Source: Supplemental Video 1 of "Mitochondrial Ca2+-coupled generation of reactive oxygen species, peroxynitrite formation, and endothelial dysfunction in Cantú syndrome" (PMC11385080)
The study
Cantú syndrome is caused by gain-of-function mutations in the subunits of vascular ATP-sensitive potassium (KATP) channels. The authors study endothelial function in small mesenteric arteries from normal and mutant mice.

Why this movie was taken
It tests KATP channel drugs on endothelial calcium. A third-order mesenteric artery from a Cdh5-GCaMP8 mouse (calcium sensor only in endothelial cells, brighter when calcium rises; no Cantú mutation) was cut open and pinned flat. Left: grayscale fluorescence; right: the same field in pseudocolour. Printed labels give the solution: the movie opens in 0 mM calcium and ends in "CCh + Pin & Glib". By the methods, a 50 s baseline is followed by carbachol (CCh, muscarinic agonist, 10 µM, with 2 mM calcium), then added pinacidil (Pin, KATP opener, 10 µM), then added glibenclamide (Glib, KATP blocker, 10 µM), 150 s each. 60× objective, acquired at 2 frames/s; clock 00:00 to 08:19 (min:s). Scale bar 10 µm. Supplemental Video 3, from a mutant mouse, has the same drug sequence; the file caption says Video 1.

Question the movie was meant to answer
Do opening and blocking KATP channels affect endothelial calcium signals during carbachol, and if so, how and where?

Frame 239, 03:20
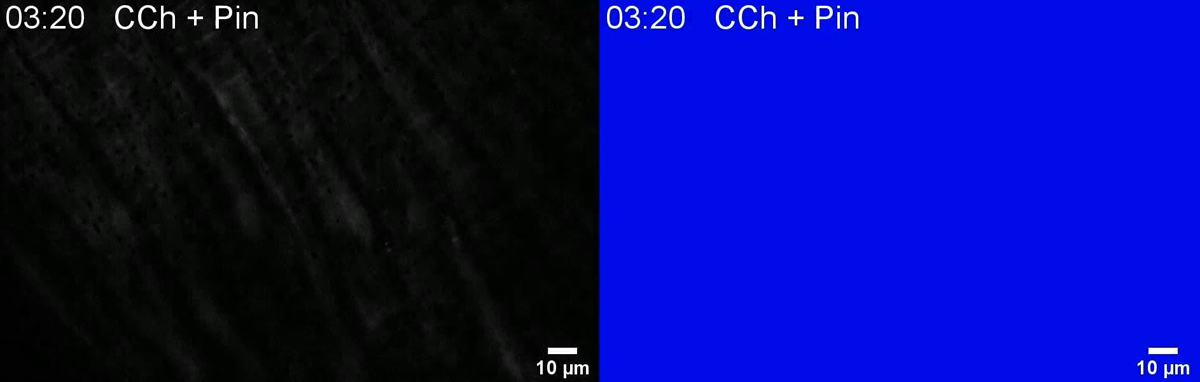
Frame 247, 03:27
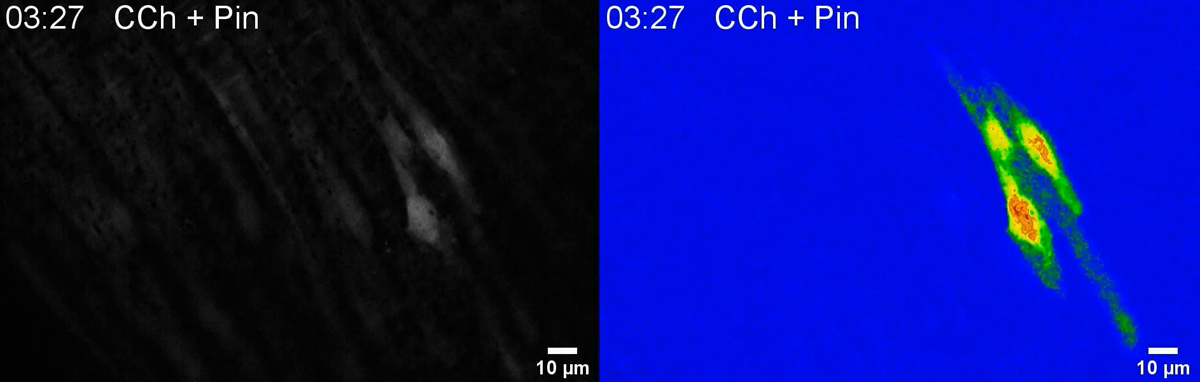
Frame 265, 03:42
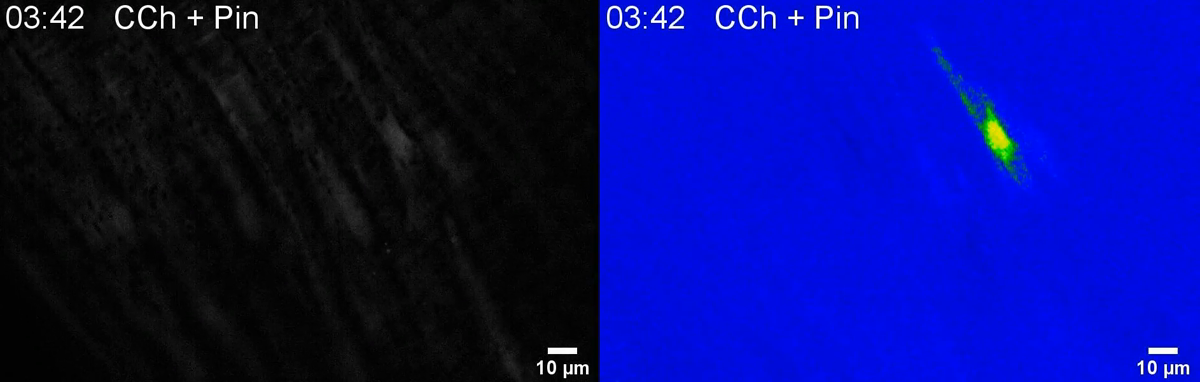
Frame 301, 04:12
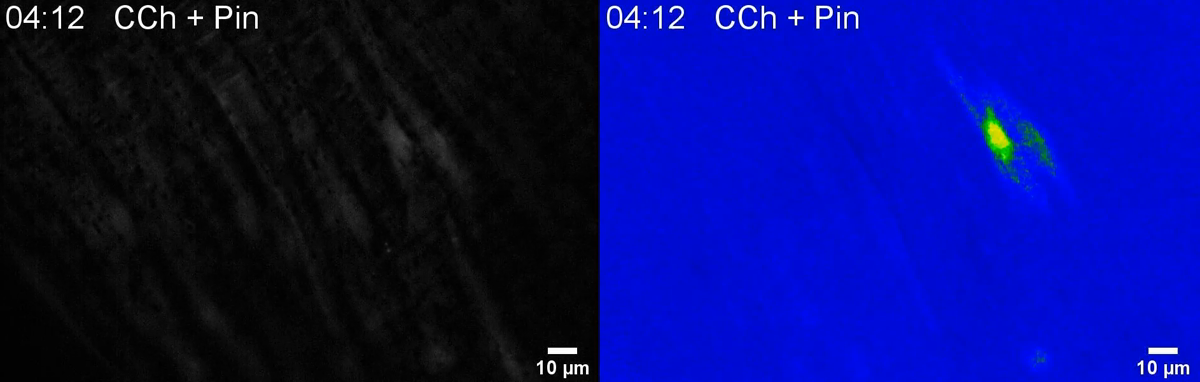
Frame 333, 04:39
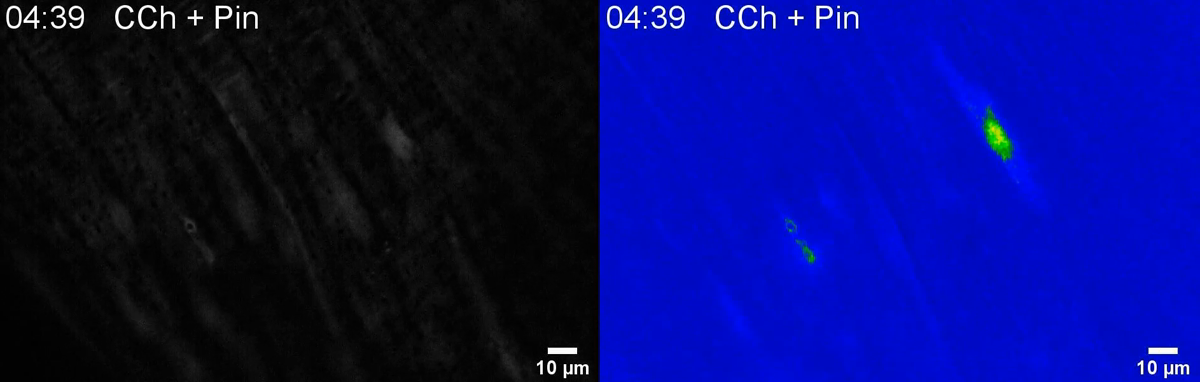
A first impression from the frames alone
One cell changes from brief transients to a raised plateau of over 100 s under pinacidil while its coupled-looking neighbours recover. Seen: this cell fired for 4-6 s under carbachol. From 03:23 its calcium stays raised, with fluctuations about every 10 s, until about 05:10, while neighbours clear by about 03:33. Known: hyperpolarization increases the driving force for calcium entry, but coupled endothelial cells should share voltage. Inference: the cell may have extra entry channels (TRPV4, Orai), slow extrusion, weak coupling or damage. It would be a candidate cell in which KATP opening changes signal form, not just event rate.

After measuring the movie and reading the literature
One artery-lining cell holds high calcium, neighbours spike
Just after the switch to a potassium-channel-opening drug, one artery-lining cell out of eight active sites measured changed from calcium blips of about 4 seconds to a signal held near peak in its cell body for over 90 seconds, while the others kept making brief blips; whether the drug caused it is untested, and the paper's published trace of this same cell does not show the held signal.

Untested first: no calcium removal, channel block, carbachol-only time control, vehicle switch, dye coupling or viability dye exists for this event. Cause and mechanism are open.

The lining of a small artery answers carbachol with brief calcium spikes. One cell of eight active sites did something else. Under carbachol it fired three spikes of about 4 s. About 3 s after the "Pin" label its brightness rose to the same height and stayed there for about 93 s before the first deep dip (103 s including it), then fell, gave a slow hump and recovered. The seven other sites gave events of at most 9.2 s. Drift, clipping and field brightness do not explain it.

Two details change the first account. The cell itself leads the spread by 2-3 s; the tapered cell does not. And a strip along its thin process pulses nine times, every 11.5 +/- 1.8 s, reaching baseline in 8 of 8 troughs while an oval at the cell body stays raised. This contrast is weaker than the plateau: the strip correlates with the body at only 0.31, no more than with distant background (0.33), and it may be another cell.

Single carbachol spikes in the same body cleared within 4.2 s in 3 of 3 cases, so closely spaced spikes alone would not hold it up; continued supply or slowed clearance is inferred. Indicator saturation may flatten the top.

Pinacidil as cause is doubtful, about 35%. First large carbachol responses took about 75 s, this took 3; neighbours fired together, and Video 3 bursts at the same join. The plateau ended in pinacidil. Three other sites were bright for long periods without pinacidil, though more slowly or flatly. In Video 2 three sites stay raised in pinacidil with calcium; Video 3 has no isolated match.

The paper measures amplitude, frequency and active sites. Figure 4 places ROI 3 on this cell: its trace shows the spikes, bumps and late hump, but no plateau. A fixed first-ten-image baseline should not remove it; a rolling baseline gives a similar shape, except for a taller onset peak than the figure shows. That such a step was used is inference. Supp Fig 8B looks similar for two Video 2 cells.

Endothelial oscillation, sustained phases and cell differences are known. What is left is one cell, coinciding with one drug switch, and a published trace that omits its held calcium. Re-plotting Figure 4 with fixed F0 and a carbachol-only control would decide most of it.

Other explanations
1. Time-dependent or solution-switch response independent of KATP (about 40%; rival to drug cause, not to the plateau). For: 3 s onset, multi-cell event at the same join in Videos 1 and 3. Against: no such plateau at the CCh switch. Not excluded.
2. Indicator saturation or slow nuclear signal. For: flat top at transient height (42 vs 41-46), raised oval of nuclear size. Against as sole cause: transients in the same body decay in 4 s; intermediate levels of 31-37 occur later. About 40% as contributor, 10% as sole cause.
3. Injury (about 10%). Against: returned to base and rose again. For: no activity and low fluorescence in Glib, though the field is dimmer. No viability dye.
4. Coupling. For coupling: B and C rise 2-3 s after A; C's second Pin event (264 s) meets an A pulse (265.9 s); junction-region r=0.53. Against: C's first event follows A's onset but precedes the first detected process pulse (210.5 s); C overall r=0.30; B's later events (224, 270 s) fall between pulses, r=-0.21. Cannot tell.
5. Process strip is a different cell (about 25%): low body correlation, weak CCh response. Would remove the body-process contrast but not the plateau.
6. Focus, drift, compression or scaling (under 3%).

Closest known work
Nearest opened: PMC11385080 (source): same cell, pinacidil-amplified events and need for external calcium; draws the cell without its plateau.
PMC4836367 (opened, passages): intact artery, acetylcholine; oscillations and very different time courses between cells. Differs: no KATP opener, no one-cell spike-to-plateau switch in passages read.
PMC11727411 (opened, passages): Cdh5-GCaMP8 carotid; flow widens the range of event durations (median without flow 3.6 s), KCa2.3 supports this signalling. Differs: population statistics, KCa and flow.
PMC5688774 (opened, passages): cultured uterine artery endothelium; bursts over a sustained phase, rhythm not tied to voltage. Differs: ATP, culture.
PMC4957432 (search abstract only): nuclear and cytosolic calcium may differ; model.
Left as new: only the single-cell plateau coinciding with the pinacidil switch, and its absence from the published trace.

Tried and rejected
Duplicate frames, drift, clipping, field brightness as causes: rejected. Summation of single transients: disfavoured by the cell's own decay. Near-body trough values in a check not used, because their late base included the slow hump. Block event detection was confounded by slow trends in thin static lines; site traces were used. Tapered cell as initiator: not supported. Video 3 long elevations as replicates: rejected. Corrected from my first draft: trough retention is 86-114% for seven cycles and 48% for the eighth, and only one of C's two Pin events meets a process pulse. Searches found no single-cell plateau switch under a KATP opener; open-access titles and abstracts only.

